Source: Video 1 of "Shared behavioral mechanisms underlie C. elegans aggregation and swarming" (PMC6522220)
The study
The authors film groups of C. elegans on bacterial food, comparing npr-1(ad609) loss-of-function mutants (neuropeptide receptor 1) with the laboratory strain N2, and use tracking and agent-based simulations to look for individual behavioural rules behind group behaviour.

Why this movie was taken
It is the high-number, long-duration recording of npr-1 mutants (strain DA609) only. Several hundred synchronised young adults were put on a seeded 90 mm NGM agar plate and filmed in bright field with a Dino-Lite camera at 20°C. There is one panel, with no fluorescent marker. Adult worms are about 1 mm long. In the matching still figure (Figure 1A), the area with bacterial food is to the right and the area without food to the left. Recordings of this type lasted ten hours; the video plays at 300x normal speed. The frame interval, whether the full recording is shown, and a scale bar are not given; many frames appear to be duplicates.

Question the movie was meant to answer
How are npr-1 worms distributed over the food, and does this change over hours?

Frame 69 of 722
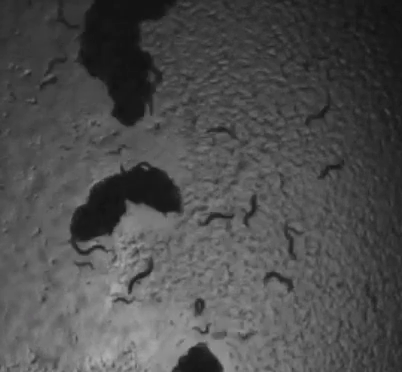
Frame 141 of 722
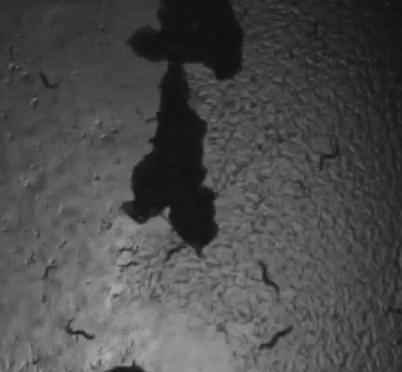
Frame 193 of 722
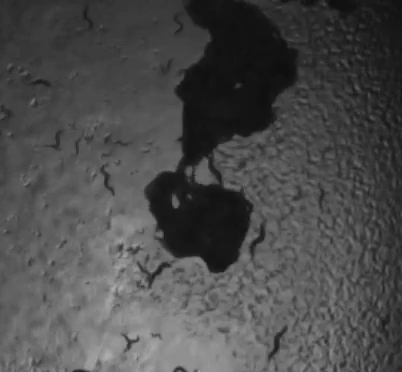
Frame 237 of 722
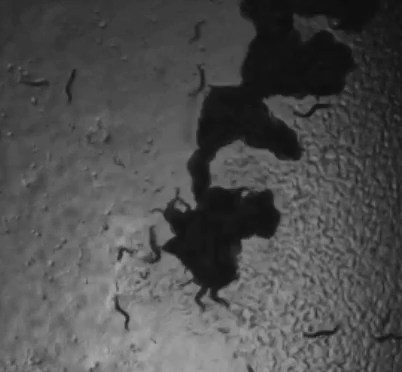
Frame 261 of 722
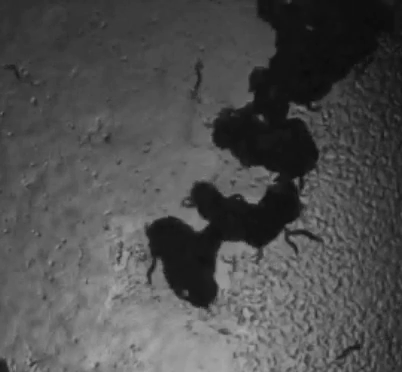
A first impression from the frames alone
Cohesion off food may have a minimum group size. Seen: a detached group of many worms stays packed on mostly grazed ground (297-331), while a small knot cut from it dissolves (about 351-371), and contacts of a few adults on stripped agar part quickly (618-625, 638, 700-721). Inference: packed worms could create a self-sustaining cue, such as locally low oxygen, that a pair cannot. Hunger, remaining food and visits to residue also differ between these cases.

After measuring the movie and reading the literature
Large worm clump was eating leftover food
The one big clump of social worms that seemed to hold together on bare ground was in fact stripping a leftover island of bacteria, so this movie cannot show that a clump needs a minimum size to survive off food, although one small clump did stay packed for some minutes on ground with no visible food.

The test this idea needs, groups of different size on equally bare ground, is not in the movie. There is one large clump, one knot and one small group at the left edge.

The first reader's events are real. A clump stands apart from the main swarm for about ten minutes, loses a quarter of its area and bridges back. The tip it leaves dissolves in about two minutes. But the clump was not on grazed ground. The swarm had grazed round a patch of lawn and left an island. At all six frames tested, 82-97% of the clump's footprint looked like lawn before it arrived and 2-3% after, while shifted control footprints on lawn stayed lawn and on grazed ground stayed smooth. The authors' Figure 1A outlines the uneaten part of this island just before the clump separates, and shows the knot on the no-food side.

Three results count against a size threshold. The large clump was feeding. Large groups inside the field end by merging, so their lifetime is unseen. And a group close to the knot in size held together for at least 16-18 frames in full view, against about 12 for the knot.

Several results also count against food as the whole story. That left-edge group sat on ground whose texture hardly changed before, after or late in the movie, so it stayed packed with little or no visible food. The knot's ground had been as lawn-like as the clump's, and less covered at 351, yet the knot fell apart. Lawn usually looks bare after 24-32 frames of cover, and 45-71% of each large group lay on ground covered longer. So packed worms seem to linger on eaten ground. Slow leaving, bacteria held between bodies (reported in PMC7202895) or an oxygen cue could each do this; none was tested.

The late adult contacts are weak controls, since several involve a fixed object or a small worm. Video 2 and the simulated Video 7 cannot test the point.

The source paper already reports and models that npr-1 clusters disperse when food is gone. The nearest other papers opened treat worm density on a lawn (PMC7202895) and starved larvae above a threshold density (PMC4445038). I found no lifetime-by-size measurement for adult npr-1 groups off food in five searches, and this movie does not supply one. Verdict: real events, a mistaken premise about the ground, and an unsupported hypothesis.

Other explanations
1) Minimum size, through a self-made low-oxygen cue (~7%). For: 1 clump outlasts 1 knot on ground of similar food history. Against: left-edge group of about the knot's size lasts longer (at least 16-18 frames against 12); large groups censored; no oxygen data; the source calculates only shallow gradients from worm tissue. PMC7202895 measured strong depletion in swarms but credits bacteria concentrated in them.
2) Smooth dependence on size through loss at the edge (~40% as contributor; can coexist with food). For: knot and remnant dissolve; clump loses about a quarter of its area in ~4 min. Against: knot and left group differ at similar size; two dissolutions cannot give a curve.
3) Bacteria trapped between worms, so a group carries food (~25% as contributor). For: reported in PMC7202895; would explain packed worms over eaten ground and the left group. Against: not visible here.
4) Segmentation artefact (~5%): small areas vary with threshold, but the knot's loss is plain by eye.
5) Late contacts show failed pair cohesion (~10%). Against: fixed object and small worm.

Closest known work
PMC6522220 (source; opened in parts): nearest. Same clusters; dispersal tied to food depletion. Size not tested.
PMC7202895 (opened; about the first third read): swarms of thousands of N2 or npr-1 concentrate bacteria and deplete oxygen; pattern onset depends on worm density; npr-1 cluster at low density. Differs: formation on a lawn, not survival of a detached group off food. It also reports accumulation round an oxygen-depleting chunk in a bacteria-free region.
PMC4445038 (opened; passages read): starved L1 larvae aggregate off food above a threshold density. Differs: larvae, needs ethanol or acetate, little affected by oxygen.
PMC5730589, PMC3254649: search entries only, not opened. Rogers 2006 and Gray 2004: known only through citations.
Left as new: only an untested lag between loss of visible food and break-up of a packed group.

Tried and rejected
(a) Splice or repeat artefact: differences continuous apart from an identical start (frames 1-7) and regular compression jumps; compression smears at the very end. (b) Lifetime against size: 2 interior dissolutions, so no fit. (c) Accumulated cover as a food clock: biased by early-uncovered edge pixels; for the left group it counts only from frame 1, and it went partly against food. (d) Ring texture round groups: no useful difference between clump and knot, raised by worms and debris. (e) Worm counts from area: piling. (f) An earlier draft gave the food account 75% and called the left group's ground simply smooth; lowered after a check confirmed that group stayed packed with little or no removable texture beneath it. (g) Video 2: no food or off-food group to test.

